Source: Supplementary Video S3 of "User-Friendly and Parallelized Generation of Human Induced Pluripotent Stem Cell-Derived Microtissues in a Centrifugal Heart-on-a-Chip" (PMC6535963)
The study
The authors spin cardiomyocytes into small dog bone-shaped chambers (shaft 150 µm wide, 1 mm long) of a microfluidic chip, culture the tissues under a perfused medium channel separated by a porous membrane, and analyse their motion from video.

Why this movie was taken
It follows tissue in long-term culture; a companion movie shows day 2. Cardiomyocytes derived from human iPSC line GM25256 are filmed on day 28 after seeding, with no drug treatment mentioned. Left: raw bright-field video, no fluorescent marker. The dark vertical band is most likely tissue in the chamber shaft. Right: same video with red arrows showing local displacement from block-matching optical flow (OpenHeartWare). Bottom: spatially averaged velocity (µm/s) against time (s); the whole trace is always drawn, and a red dot marks the current frame. Recording is described as 17 fps; the plot covers about 7.8 s. Scale bars 150 µm.

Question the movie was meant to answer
Does the tissue move on day 28, and if so, where, in what direction and with what timing?

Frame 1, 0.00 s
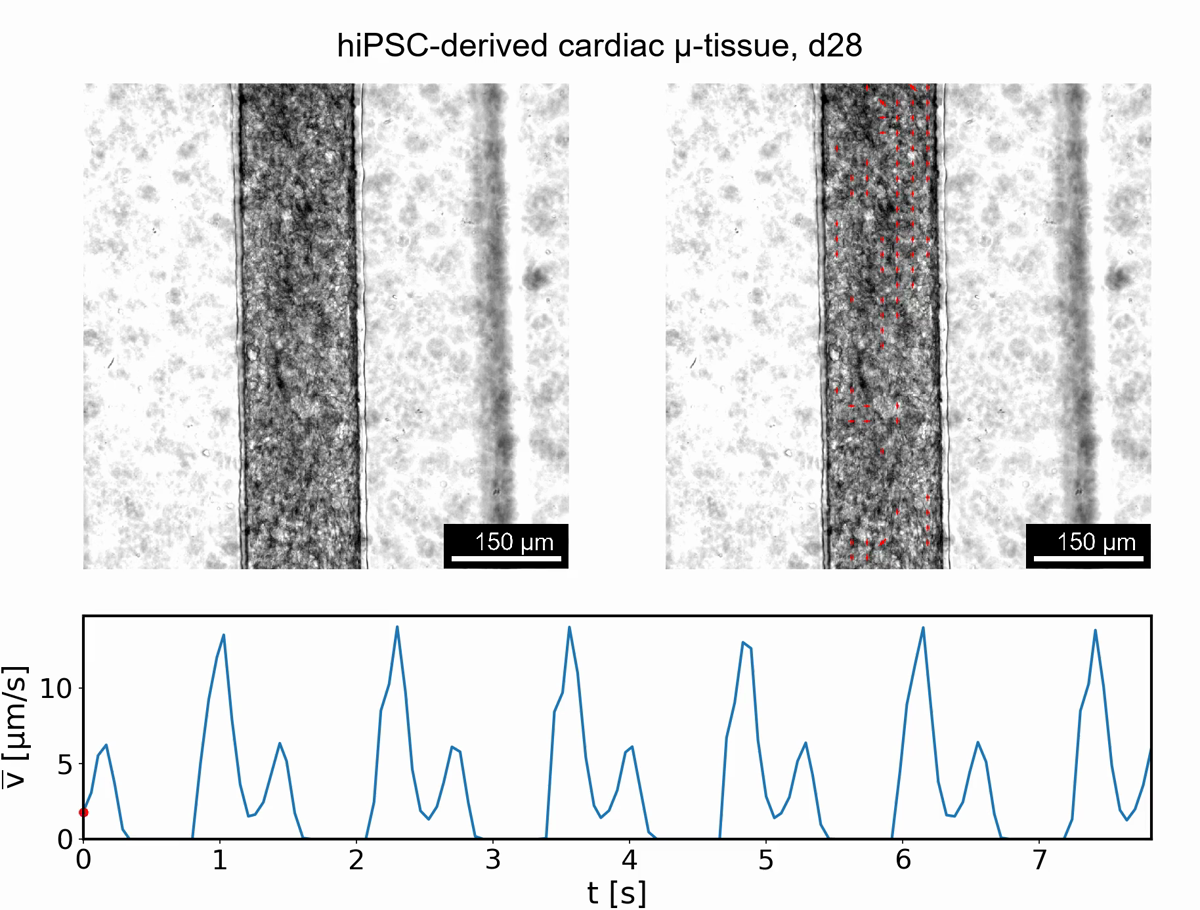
A strip of human iPSC-derived cardiomyocytes fills the chamber shaft, packed side to side between its walls after 28 days in culture. In cardiomyocytes generally, an action potential opens L-type calcium channels, calcium entry triggers further release from the sarcoplasmic reticulum, and calcium binding to troponin lets myosin pull on actin. Relaxation follows as SERCA and the sodium-calcium exchanger clear the calcium. Gap junctions spread excitation so that neighbours shorten together. None of these molecules is labelled here; the movie tests only their mechanical outcome, whether the aged tissue still moves, along which axis and with what rhythm.

The tissue is probably near peak shortening and just beginning to relax. Its mean speed is low, just under 2 µm/s, and the plotted trace rises next into a small peak of about 6 µm/s. In the later complete cycles, such a small peak follows a taller one and precedes a motionless pause, the expected order of fast contraction, slower relaxation and rest. Speed carries no sign, so the arrows must confirm this. For now they are short, patchy and mostly parallel to the shaft, densest along one side of the strip, suggesting that cells there are already moving lengthwise while much of the tissue is almost still.

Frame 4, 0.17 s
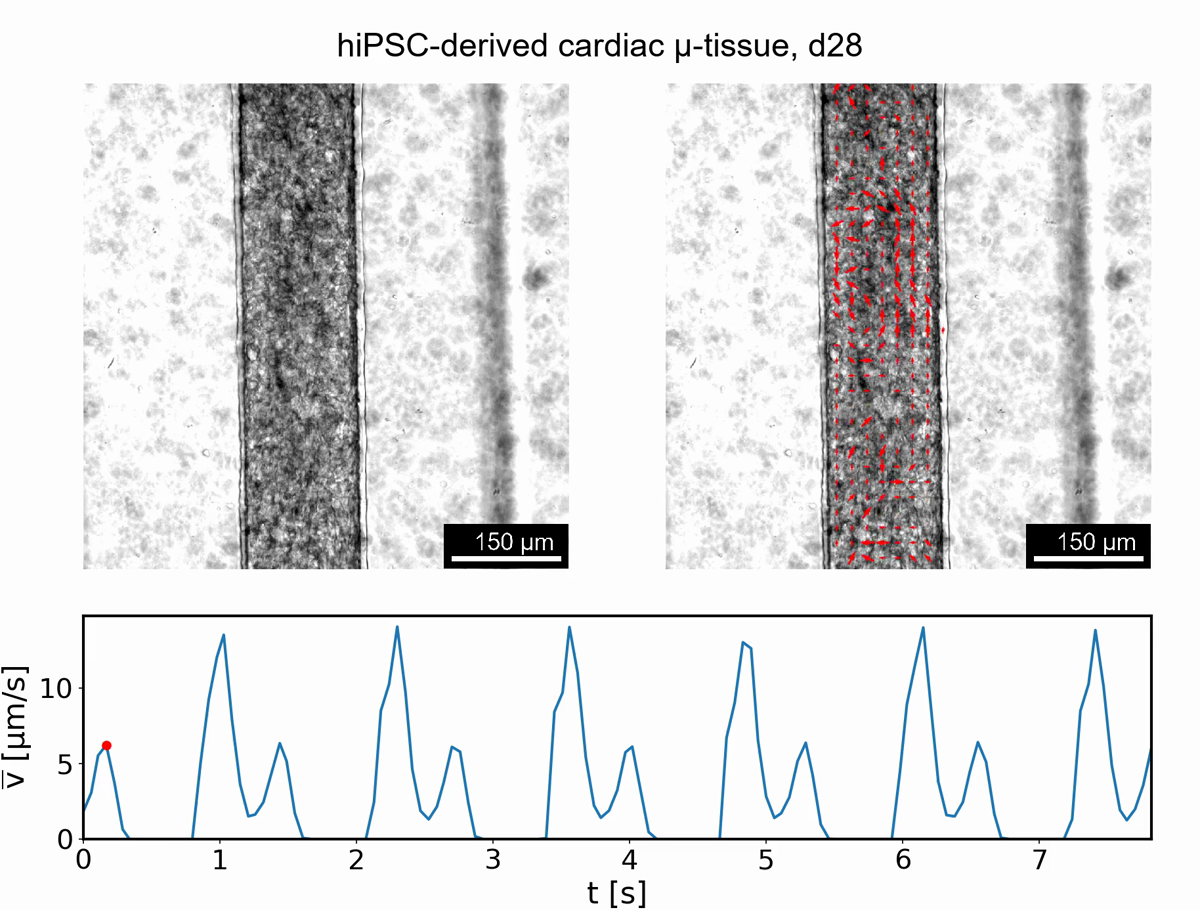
The tissue is probably in the fastest part of relaxation: as calcium leaves the cytosol and myosin heads detach, elastic recoil carries the cells back toward rest length. Mean speed climbs from just under 2 to about 6 µm/s, the top of the small peak, yet this adds up to under 1 µm of average travel, so the bright-field texture barely shifts.

The cells do not all move together, or in one direction. Those in a band along one side speed up first, mostly lengthwise toward one end of the shaft (end A). By 0.17 s the opposite edge has joined, and over part of its length it moves the other way, toward end B, with oblique and sideways motion between. The two sides therefore slide past each other, as expected if one side shortened more than the other and both now recoil.

Electrical conduction in such tissues usually takes only milliseconds over this distance, so a lag of roughly 0.1 s more likely reflects uneven calcium removal, stiffness or attachment. Relaxation remains an inference until this motion can be compared with the larger stroke.

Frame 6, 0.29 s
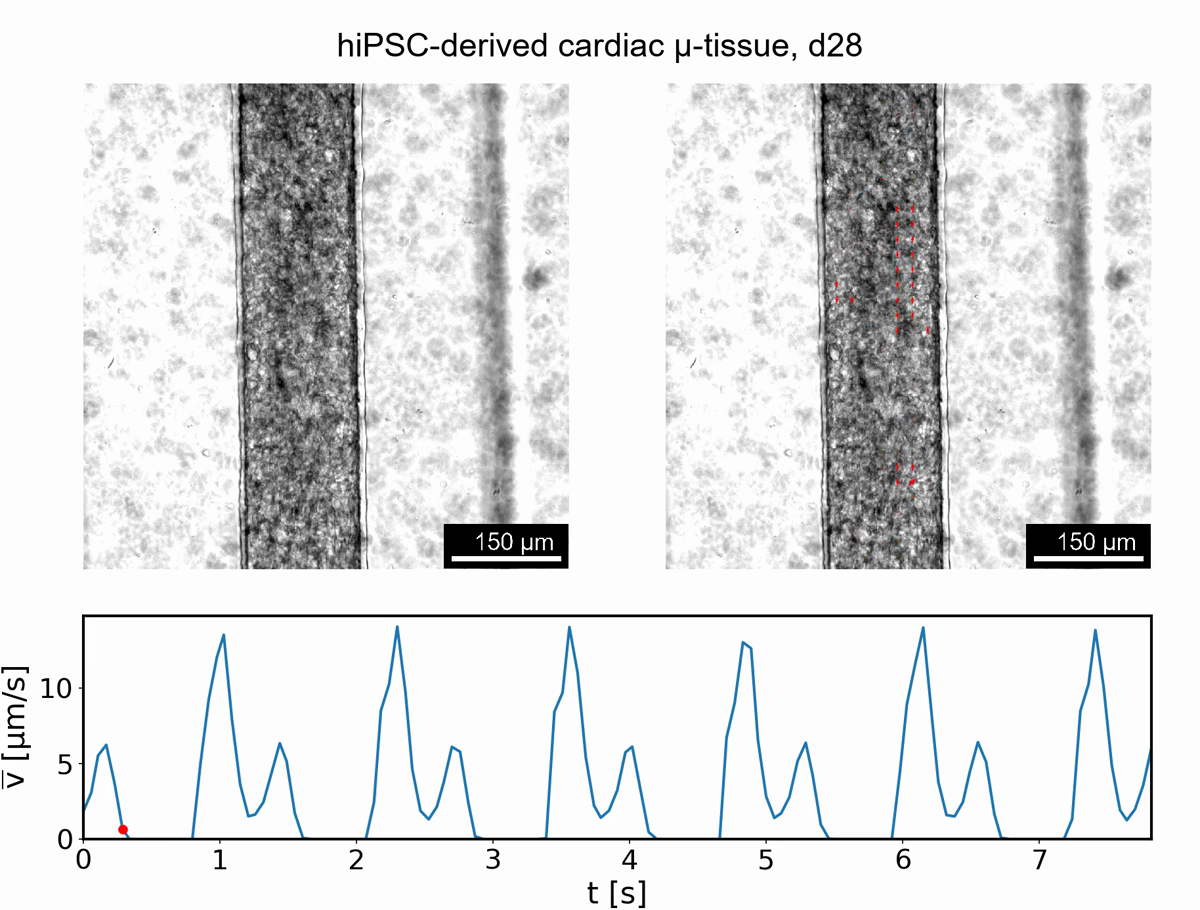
The tissue is coming to rest, probably at the end of relaxation: few myosin heads should still be pulling, and as the cells near rest length, elastic recoil has little left to drive. Mean speed falls from about 6 to 3.7 and then 0.6 µm/s within 0.12 s.

Sideways and oblique motion fades first. Cells in a lengthwise band along one side keep moving toward the same end of the shaft, and by 0.29 s this band and a few small patches are all that still move measurably. These cells also started first, which changes the earlier reading of the lag: they probably travel farther, so their motion clears the detection limit sooner and stays above it longer. Better cell alignment or looser attachment to the wall could explain that, without a true delay on the other side.

The trace's coming drop to zero therefore means motion too small to measure; slow residual lengthening could continue unseen.

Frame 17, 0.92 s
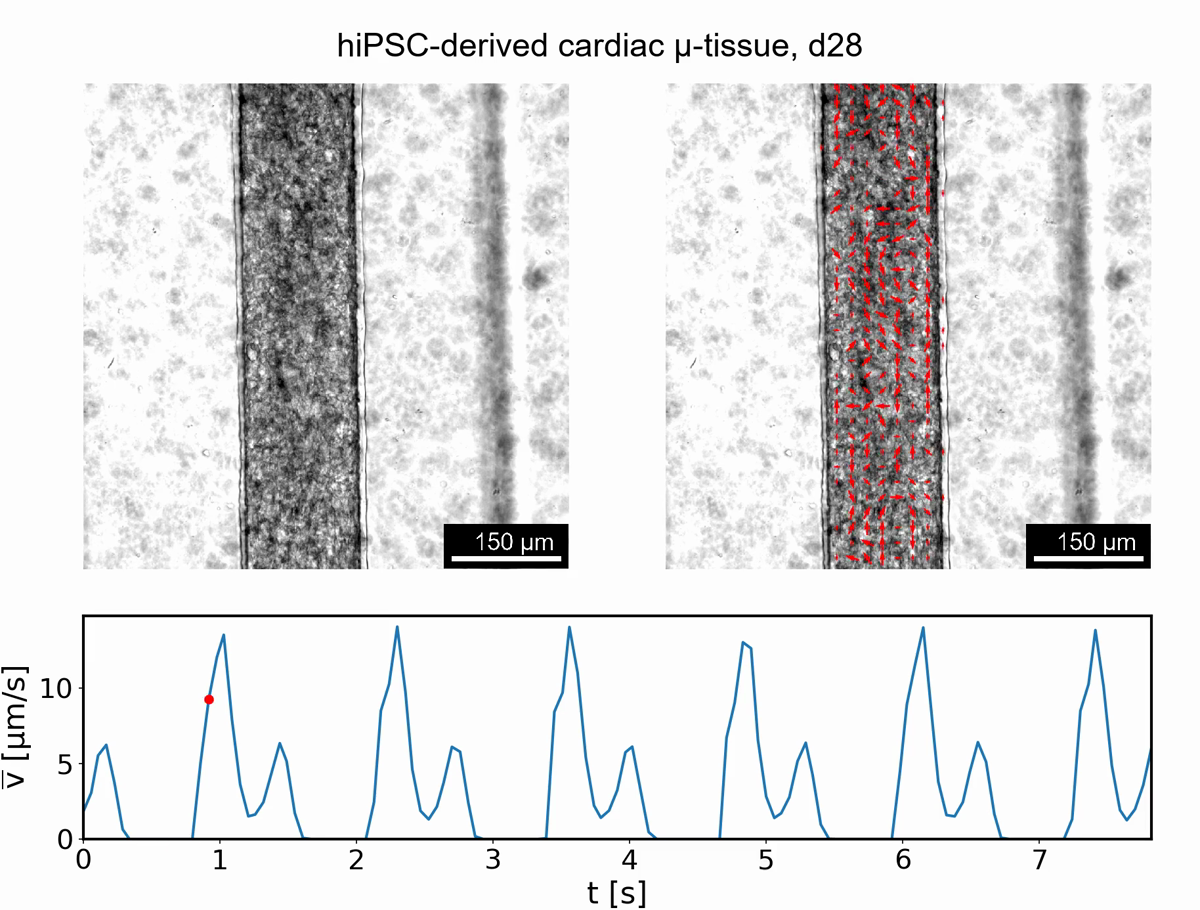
The cardiomyocytes have rested and are now contracting, probably because a new action potential has released calcium throughout the strip. No motion is detected for about 0.45 s, then mean speed climbs from zero at 0.80 s to about 9 µm/s at 0.92 s.

The stroke opens with a brief shift of the whole strip. At 0.86 s nearly all cells, on both sides and along the visible length, begin to move toward end A, by about 0.4 µm on average and most in the side band. By 0.92 s cells inside the strip already turn toward end B while those along the edge still go toward A. Cells nearer or beyond end A may pull slightly ahead of the rest, until the remaining cells develop force and pull back. Each arrow spans two frame intervals, so the arrows run ahead of the texture, which has not yet shifted at 0.92 s.

All visible cells start within a frame, as expected from gap-junction coupling: in one hiPSC-derived heart patch, excitation travelled about 25 cm/s (PMC5705709), which would cross this field in about 3 ms. With no pacing mentioned, the beat is probably spontaneous.

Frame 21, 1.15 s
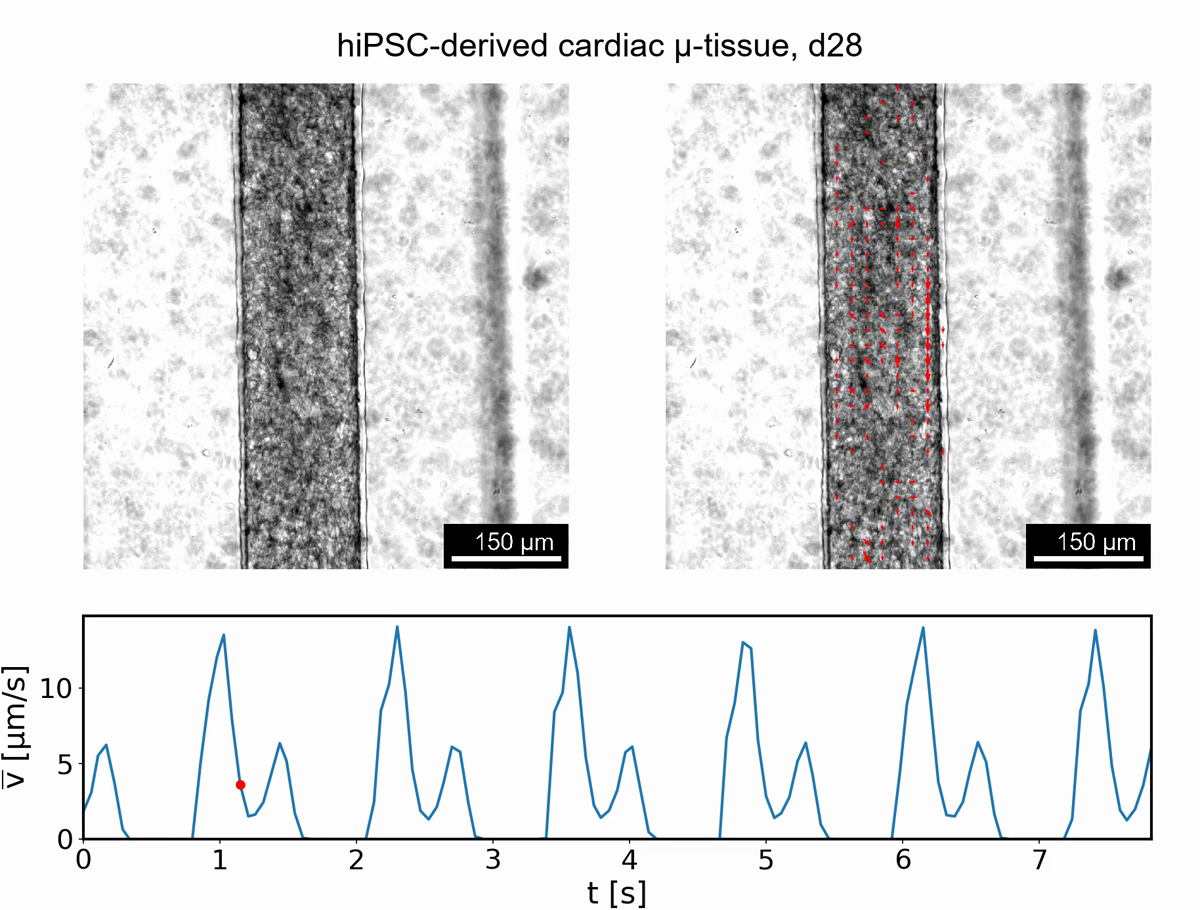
The cardiomyocytes reverse their first shift and complete most of their shortening. Mean speed climbs to about 13.5 µm/s at 1.03 s, then drops to about 3.6 µm/s by 1.15 s. This slowing need not mean that force is fading: myosin may still be pulling while stretched matrix, neighbours and anchored ends increasingly resist it.

From 0.97 s the side band moves lengthwise toward end B, against both its shift at onset and its earlier recoil. Its cells finish roughly 2 µm from rest toward B, while the middle of the opposite edge goes nearly 1 µm toward A. Nearer end A cells cross toward the side band, and nearer end B they cross away, so the tissue circulates as a loop. Rigid walls and nearly constant volume would produce this if one side shortens more strongly. Motion dies away first toward the ends of the visible stretch, leaving the side band moving longest.

The trace adds up to roughly 3 µm of average travel since onset, yet cells end only about 1.1 µm from rest. They take an indirect path, going briefly toward A and then back past rest.

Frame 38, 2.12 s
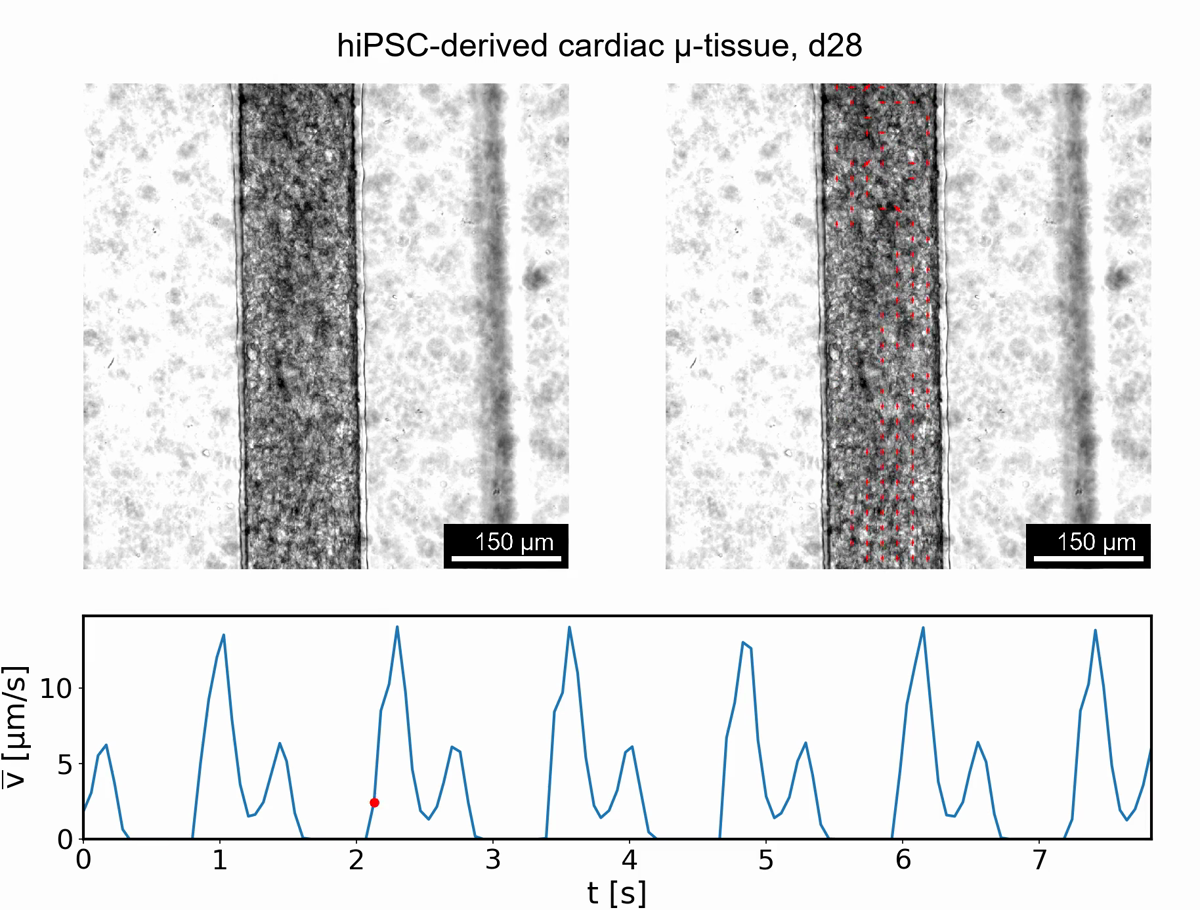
The cardiomyocytes recoil to rest, pause and begin another beat, probably as calcium is cleared and a new action potential then releases it again. Mean speed dips to about 1.5 µm/s near 1.21 s, rises to about 6 µm/s at 1.43 s and reaches zero by about 1.61 s. The side band now moves toward end A and the opposite edge toward end B, so over most of the strip the second stroke reverses the main part of the first. It adds up to about 1.3 µm, which matches how far the cells had been displaced, and leaves only about 0.1 µm of slower creep. That makes the second peak the mechanical return, although calcium is not seen. The dip never reaches zero because the side band near end A starts back while its middle still holds.

After about 0.45 s of rest the strip shifts toward end A again. Detectable arrows lie mainly on the side band and toward end B; the opposite middle moves the same way but only about 0.1 µm, against about 0.4 µm. That repeat points to lasting differences in alignment, attachment or stiffness. Onsets are about 1.3 s apart, near 47 beats per minute.

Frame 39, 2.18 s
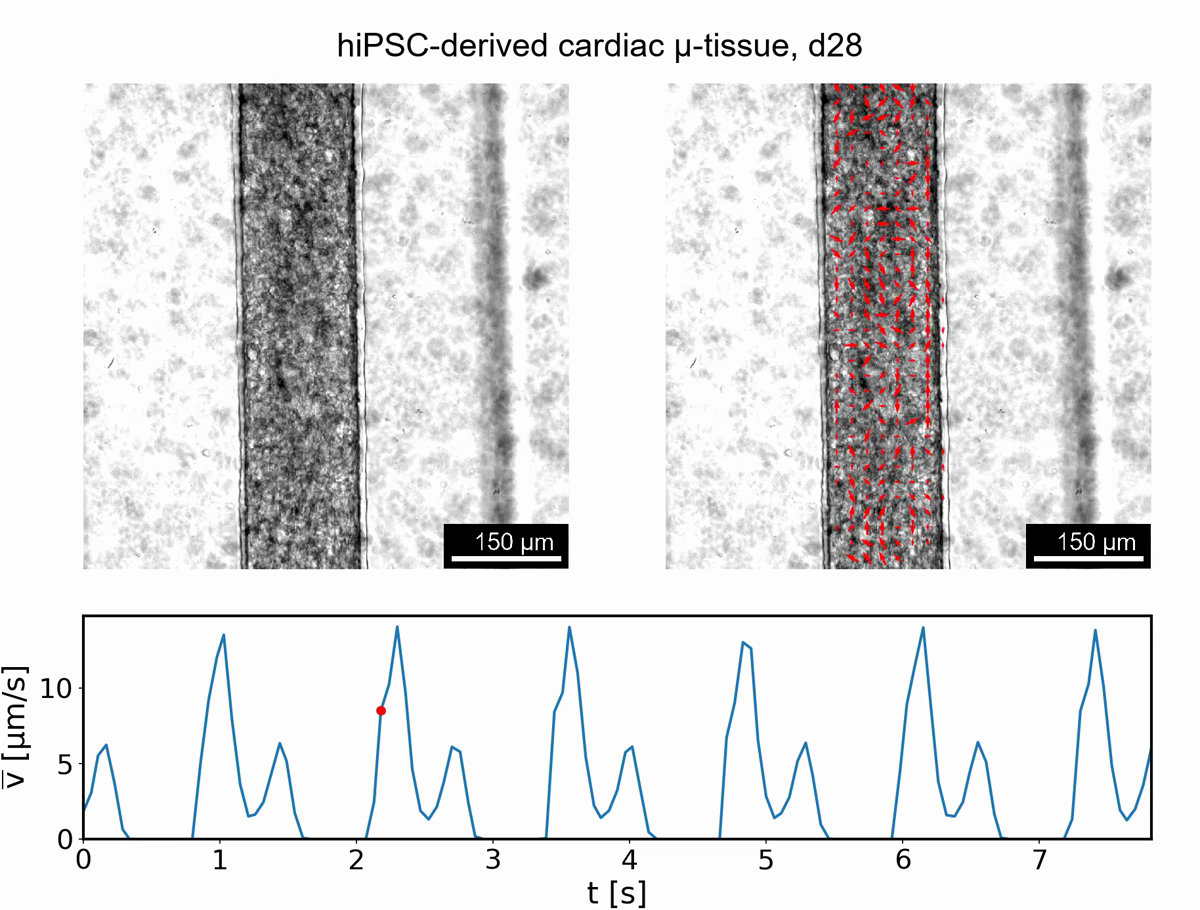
The cardiomyocytes are entering the fast part of contraction, probably as rising calcium recruits many more myosin heads across the strip. Mean speed jumps from about 2.4 to 8.5 µm/s in one frame, roughly 0.5 µm of average travel.

The middle of the opposite side, with no arrows at 2.12 s, now moves clearly too. Its first movement was probably too small to register, so no real delay across the strip need be assumed.

The tissue is caught turning. Most of the side edge still moves toward end A in the opening shift, but its stretch nearest end A already moves toward end B, as do many cells inside the strip. The opposed arrows that meet along the edge therefore mark a reversal beginning near end A and in the interior, more than a fixed zone of local shortening. Cells near end A may be pulled back first because the rest of the strip has now developed force; uneven onset of force, stiffness or attachment could each set this order. The middle moves obliquely, as expected while the edge and interior slide past each other.

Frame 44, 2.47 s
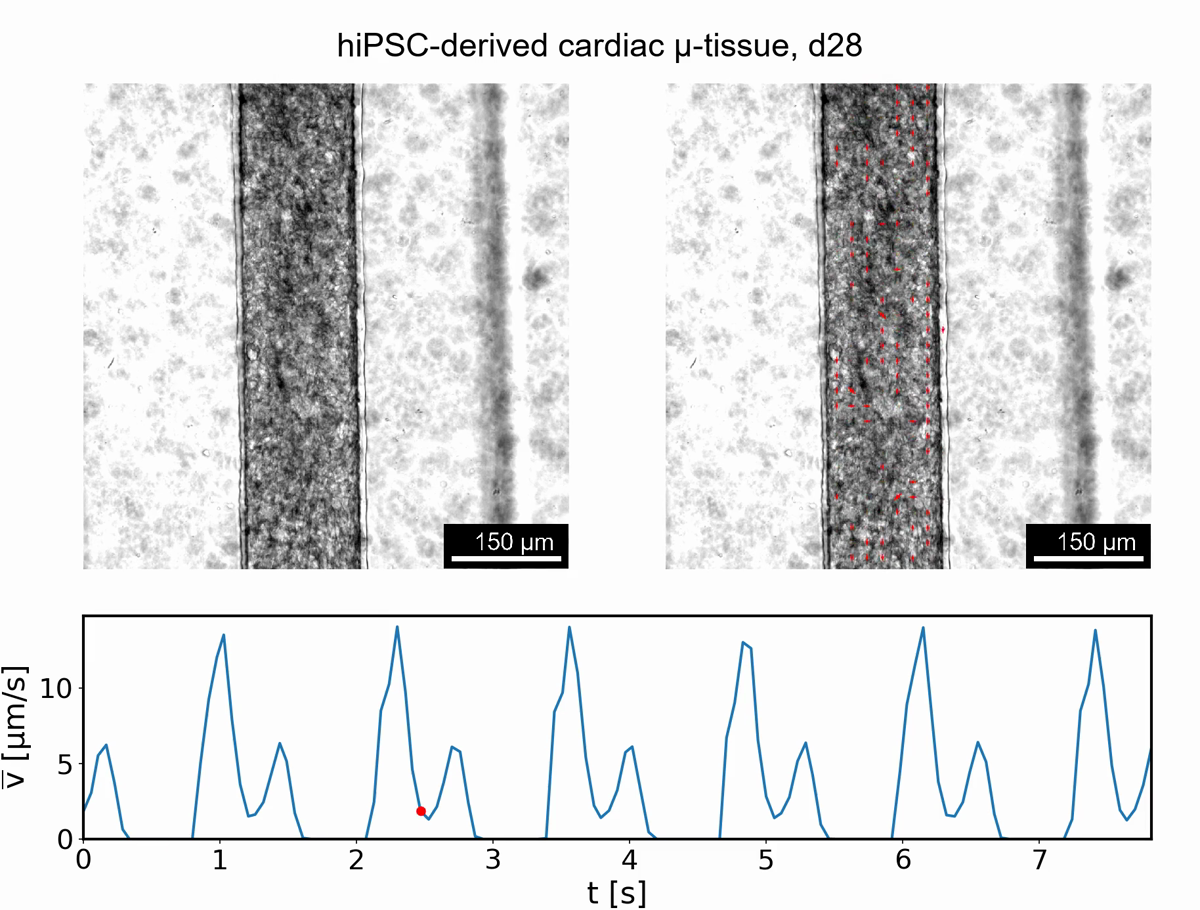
The cardiomyocytes complete most of their second full shortening and are nearly at peak contraction, probably as myosin pull comes into balance with resistance from stretched matrix and anchored ends. Mean speed climbs from 8.5 to about 14 µm/s at 2.29 s, then falls to about 1.9 µm/s by 2.47 s. The trace adds up to roughly 3 µm of average travel since onset and the cells lie about 1.2 µm from rest, much as in the previous beat, so the rest between beats was probably long enough for L-type channels to recover and calcium stores to refill.

The spatial sequence repeats too. At 2.24 s most of the strip moves toward end B, with part of the edge turning last. At peak speed the opposite side swings toward end A and cells between cross sideways, closing the same loop. The ends of the visible stretch then quieten first and the band's middle stays active longest, to 2.41 s.

The cells arrive at almost the same positions as in the first beat. This favours fixed differences in alignment, attachment or stiffness, and shows that the mixed directions are not mainly tracking scatter.

